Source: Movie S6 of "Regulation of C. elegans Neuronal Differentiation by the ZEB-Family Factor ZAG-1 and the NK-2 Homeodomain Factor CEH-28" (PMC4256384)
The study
The authors compare neuronal gene expression and feeding movements in wild-type and mutant worms. The pharynx is a muscular feeding pump with two kinds of contraction: pumps (simultaneous contraction of anterior and very posterior muscles, opening the lumen) and peristalses (a wave-like contraction along the isthmus, the narrow central region). M4 is a motor neuron to the isthmus muscle. Animals lacking zag-1 were already known to arrest as larvae and be unable to feed.

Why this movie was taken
It is one of a set of untreated and drug-treated L1 larvae. Here a zag-1(hd16) null mutant L1, of a strain with a coiled posture, was treated with 5 mM arecoline, which directly stimulates acetylcholine receptors in the isthmus muscle. Single-panel, greyscale transmitted-light view of one whole larva, with no fluorescent marker. Recorded at 25 frames/s (40 ms per frame) and played at 1/5 speed; no clock or scale bar is visible.

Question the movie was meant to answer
How do the pharyngeal muscles, including those of the isthmus, behave in a zag-1 mutant when stimulated directly with arecoline?

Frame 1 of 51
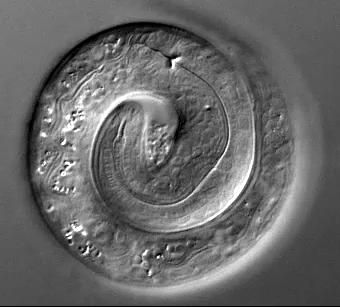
The system is the feeding apparatus of a newly hatched worm. The pharynx is a tube of radially arranged muscle around a cuticle-lined lumen, so contraction pulls the lumen open and relaxation lets it close. In wild type, pumps of the corpus and terminal bulb draw in and grind bacteria, while M4 drives the isthmus peristalsis that carries food back to the bulb. Larvae lacking zag-1 cannot feed. Arecoline bypasses the neuron by activating acetylcholine receptors on the isthmus muscle itself, so it tests whether that muscle can still contract when M4 input may be faulty.

The coiled body lets most of the gut be followed in one plane. The head appears to lie at the inner end of the coil, where a short slit is probably the buccal cavity or anterior lumen. From there a fine line follows the curve to a high-relief cleft, most likely the grinder of the terminal bulb, and the granule-flanked, wavy intestinal lumen continues in the outer turn. The presumed isthmus lumen is only a thin line, suggesting it is closed or nearly so, while the grinder plates stand out sharply. The basic pharyngeal structure therefore seems present, but one frame cannot show whether its muscles are resting, cycling or held contracted.

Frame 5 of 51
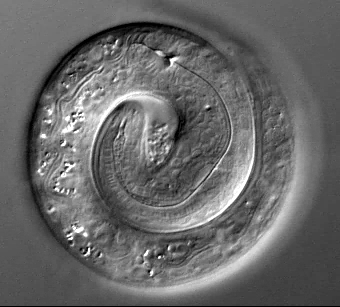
The pharyngeal muscles begin what looks like a pump: the corpus and terminal bulb contract almost together, within about 80 ms. In the corpus, the lumen just behind the buccal slit changes from a fine line to a wider, textured strip as the radial muscle fibres pull on its cuticle. At nearly the same time, a bright gap opens on the intestinal side of the grinder, so the bulb muscle is probably drawing its lumen apart and moving the plates. This argues against muscles that are all passively at rest or locked in contraction, at least in these two regions.

The isthmus lumen is displaced slightly outward but remains a thin line between the bulb and the corpus. Its shift could be passive, caused by its neighbours, and no wave travels along it, so there is no peristalsis yet. The mutant muscle can therefore contract in a coordinated way, though this interval alone cannot show whether arecoline triggered the pump or it arose spontaneously.

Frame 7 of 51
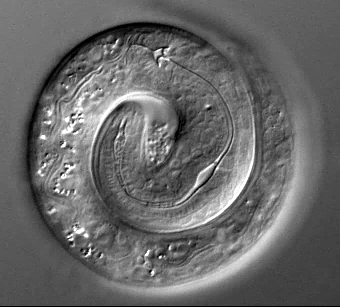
The pump deepens as the metacorpus, the muscular bulb in front of the isthmus, contracts and pulls its lumen open. Over 80 ms its faint lumen outline becomes a clear spindle, as radial muscle fibres draw the cuticle lining outward. The line between the buccal cavity and metacorpus is also partly parted, so the corpus is contracting over much of its length. In the terminal bulb, the grinder plates have shifted toward the intestine within the first 40 ms and stay there, consistent with sustained contraction of the bulb muscle.

The spindle tapers into the front of the isthmus, where the lumen line thickens slightly. In wild type, the anterior isthmus opens with the corpus during a pump, so this probably belongs to the pump. The posterior isthmus remains a thin closed line up to the grinder, and no opening travels along it. The mutant's pumping muscle therefore works strongly, but arecoline has not yet produced a visible peristalsis.

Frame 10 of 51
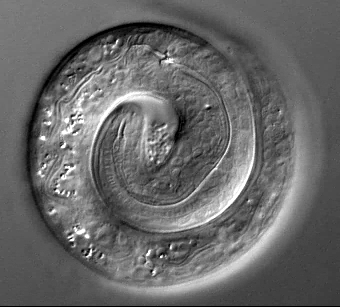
The pump ends from front to back while the isthmus muscle contracts, in what looks like the start of a peristalsis. The metacorpus relaxes first: its open spindle collapses to a narrow strip within 40 ms, and then to a line. As it closes, the front and middle of the isthmus lumen thicken. By 80 ms the widening reaches the posterior isthmus, where the former thin line becomes two parallel edges running almost to the grinder, while the front narrows again. The terminal bulb lags, with its grinder plates swinging back toward the isthmus only in the last 40 ms, consistent with its muscle relaxing.

The posterior isthmus stays parted after the corpus closes, so it is probably contracting separately from the pump rather than being pulled passively, though a slight focus shift could exaggerate its width. The opening seems to move backward, but a near-simultaneous posterior contraction remains possible. Either way, the isthmus muscle appears able to contract without zag-1, pointing toward faulty neural input, although arecoline's role needs the untreated comparison.

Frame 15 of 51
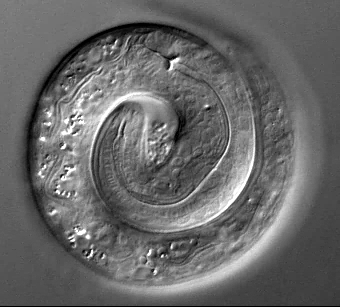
The pharynx begins to return to rest: the terminal bulb relaxes first, while the posterior isthmus muscle stays contracted. Within 40 ms the grinder plates finish swinging toward the isthmus and regain the sharp cleft of the first frame, where they stay, as expected when the bulb muscle stops pulling on them. The posterior isthmus keeps two edges leading toward the bulb. Over the next 160 ms this open stretch only shortens, from roughly the last third of the isthmus to the last quarter, and its edges beside the bulb stay as far apart as before.

The isthmus muscle therefore outlasts both corpus and bulb, which strengthens the case for a separate contraction. Its slow closure toward the bulb fits a peristalsis that is held open. In untreated wild-type L1 larvae an isthmus peristalsis lasts only about 0.11 s, and 5 mM arecoline prolongs it several-fold (PMC6499512), so the drug is a likely reason for the delay. The passage behind the grinder also closes late, after staying parted toward the intestine for about 80 ms.

No new pump follows. The corpus and bulb have let go despite the drug, but the posterior isthmus has not yet done so.

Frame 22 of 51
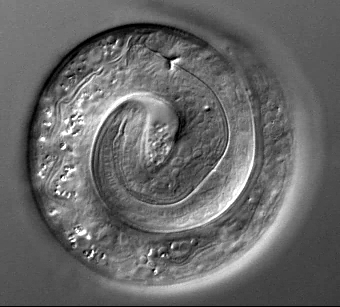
The posterior isthmus muscle finishes relaxing, and the last part to let go is the stretch beside the terminal bulb. The pair of edges there is still clear at 40 ms and faintly parted at 80 ms, but by 160 ms it has become one sharp line running straight to the grinder, and it stays that way.

The front of the isthmus closed first, its middle next and its bulb end last, so relaxation travelled backward. In a peristalsis, that order would squeeze the lumen contents toward the grinder. This strengthens the earlier reading of a peristalsis-like contraction over a simple one-step pump, although no food is visible to show transport.

The grinder plates and corpus lumen stay essentially still, so the late closure happens without any movement of the bulb or corpus that could explain it passively. The whole pharynx then rests for at least the final 120 ms. The posterior isthmus was open for about 0.35 s in all, roughly three times the 0.11 s of an untreated wild-type L1 peristalsis (PMC6499512). The contraction is therefore prolonged, as expected from arecoline, yet the muscle still relaxes fully and is not held in tonic contraction.

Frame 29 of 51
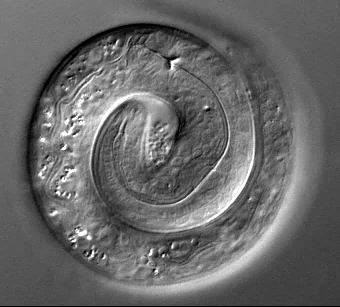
The pharynx stays at rest for this whole interval, about 280 ms. The corpus lumen remains a fine line behind the buccal slit, the isthmus lumen stays closed to the terminal bulb, and the grinder plates hold their resting cleft. With the preceding quiet period, the pause now lasts at least 400 ms, so the earlier contraction was a discrete event rather than part of rapid, continuous pumping.

The pause comes while the larva is presumably still exposed to arecoline, so receptor activation is not holding the muscle contracted. The drug probably makes the muscle more excitable, with each contraction still needing its own trigger, such as a muscle action potential or remaining neural input. The movie cannot separate these.

The coiled body and intestinal granules also stay in place, so body movement is not masking a pharyngeal contraction. One contraction followed by rest does not yet show whether the isthmus response will repeat.

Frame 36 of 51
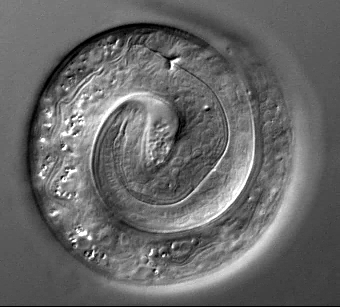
The pharynx remains at rest for another 280 ms, with no new pump or peristalsis. The corpus lumen stays closed behind the buccal slit, the isthmus lumen remains a single fine line, and the grinder plates hold their resting cleft. The quiet period now lasts at least about 680 ms, slightly longer than the roughly 0.6 s taken by the earlier cycle of contraction and relaxation.

A pause like this fits the drug. In other work, untreated wild-type L1 larvae pump about 218 times per minute, but with 5 mM arecoline only about 13 times, an effect that needs the muscarinic receptor GAR-3 (PMC6499512). Sustained receptor stimulation thus slows pumping while prolonging each isthmus contraction. In this larva the mutation may also contribute to the slow rhythm. How the drug lengthens the pause is not shown here: the muscle may be slow to recover between contractions, or its receptors may partly desensitise, and a single pause cannot tell these apart.

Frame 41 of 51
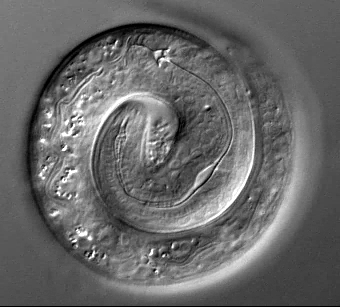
The pharynx fires a second pump, so the contraction repeats, roughly 1.4 s after the first one began. After another 40 ms or so of rest, the terminal bulb muscle starts to pull, opening a small gap on the intestinal side of the grinder. The front corpus lumen parts at about the same time and is clearly a wider, textured strip 40 ms later. The metacorpus follows, opening from a line to a slim slit and then a broad spindle within about 80 ms. Only in the last 40 ms do the grinder plates swing sharply toward the intestine, as bulb contraction peaks or nears its peak.

This order resembles the first pump, which suggests a regenerative muscle excitation spreading through coupled cells, though surviving neurons could be pacing it. The isthmus lumen bows outward and darkens just behind the metacorpus, but its posterior part remains a closed line. Whether a separate isthmus contraction will follow this pump is still open.

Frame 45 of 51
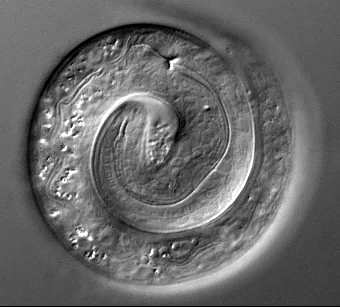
The second pump ends and the isthmus muscle again contracts after it, so the peristalsis-like response repeats. The metacorpus opens slightly further for the first 40 ms while the anterior isthmus widens, then its spindle collapses to a line within the next 40 ms. As it closes, the anterior isthmus is at its widest, the opening tapers into the middle, and the posterior line blurs. Over the last 80 ms two distinct edges extend almost to the grinder, while the isthmus nearer the metacorpus narrows. The terminal bulb relaxes only in the final 40 ms, when its plates swing back to their resting cleft, yet the posterior isthmus stays parted, so bulb pull cannot be holding it open.

This repeat makes chance or a focus shift less likely and supports a backward-moving contraction. In untreated wild-type L1 larvae only about 14% of pumps are followed by peristalsis, but with 5 mM arecoline all of them are (PMC6499512). Here it follows both, so the mutant isthmus responds in the way arecoline-treated wild-type muscle does, perhaps because the drug makes it more responsive to the pump's excitation. Two cycles in one larva cannot prove that.

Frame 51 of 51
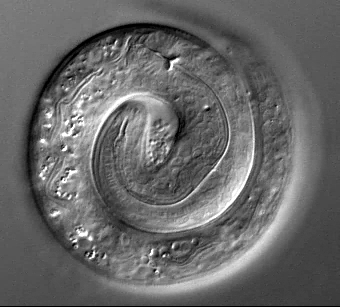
The isthmus muscle holds its second contraction and has only begun to let go as the movie ends, well after the corpus and terminal bulb have relaxed. For about 160 ms two edges lead to the bulb, as far apart beside it as at the start until they begin to draw together at the end of that time. The open stretch meanwhile shortens from roughly the last third of the isthmus to the last quarter. In the final 40 ms the edges draw closer and fade, but a parted stretch remains beside the bulb. The grinder plates keep their resting cleft throughout, so the bulb is not driving this closure. The passage behind the grinder also closes within about 120 ms, as after the first pump.

Both cycles thus show closure moving toward the bulb, as in a peristalsis, and both hold the posterior isthmus open for about 0.3 s or more. The zag-1 mutant's isthmus muscle can contract repeatedly under arecoline, with a prolonged response, which fits a feeding defect lying in neural input, probably from M4, rather than in the muscle. This larva alone cannot credit the drug, and swallowing itself is not shown.

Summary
The pharynx is a muscular tube whose radial fibres open the lumen when they contract. In wild type, pumps draw in and grind food, and M4-driven isthmus peristalsis carries it to the grinder. Over about 2 s, this arecoline-treated zag-1 larva went through two similar cycles, the second almost to its end.

At rest (0 s), the isthmus lumen was a thin closed line. The first pump began at about 0.1 s in the corpus and terminal bulb, and the metacorpus was open by 0.24 s. By 0.36 s the metacorpus had closed while the posterior isthmus opened almost to the grinder. The bulb relaxed next, but the posterior isthmus stayed open for about 0.35 s in all, closing slowly toward the bulb and finishing by about 0.7 s.

The pharynx then rested until about 1.5 s. A second pump, with the metacorpus widely open at 1.60–1.64 s, was again followed by posterior isthmus opening by about 1.72 s. That opening was shrinking toward the bulb but not fully closed at 2.00 s. The isthmus muscle therefore made prolonged but not tonic contractions, although presumably exposed to the drug throughout.

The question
With arecoline present, the mutant's corpus and terminal bulb muscles pump and relax, and its isthmus muscle makes a prolonged, peristalsis-like contraction after each pump. Frames 7 and 41 show the open metacorpus. Frames 10 and 45 show the posterior isthmus open after the corpus closes, and frames 11–19 and 46–51 show closure toward the bulb.

The movie answers clearly that the isthmus muscle can contract without zag-1, and that it can relax. On its own it cannot show that arecoline causes this, but in the companion movie of an untreated zag-1 larva the posterior isthmus stays closed through seven pumps, which supports a drug effect. The response also matches arecoline-treated wild-type L1 larvae, in which every pump is followed by a prolonged peristalsis (PMC6499512). A fault in neural input, probably M4, fits but is not demonstrated. Two cycles give no reliable rate, and no food transport is visible.

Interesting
1. The isthmus contraction followed both pumps, without appearing between them. In wild-type L1 larvae arecoline raises this coupling from about 14% to 100% of pumps (PMC6499512). Pump excitation may trigger an isthmus muscle sensitised by the drug, or another neuron may time both. The coupling here is clear but rests on two cycles. Longer recordings with and without drug, M4 ablation and muscle calcium imaging would test it.

2. The pharynx rested for about 0.8 s between cycles. Arecoline slows wild-type L1 pumping from about 218 to 13 per minute, through the muscarinic receptor GAR-3 (PMC6499512), so the pause probably reflects the drug at least in part. Slow muscle recovery, receptor desensitisation or altered pacing by neurons such as MC could add to it. The pause is certain, its mechanism unknown. Electropharyngeograms across drug doses, in zag-1 larvae with and without gar-3 or MC, could separate these.

3. The terminal bulb seemed to act in two steps: a gap opened behind the grinder before the plates swung sharply. Different bulb muscles, perhaps pm6 and pm7, may contract in sequence, or one contraction may simply build until the plates move. I am moderately sure of the order, less of its cause. Faster imaging with cell-specific calcium reporters, including wild type, would test it.

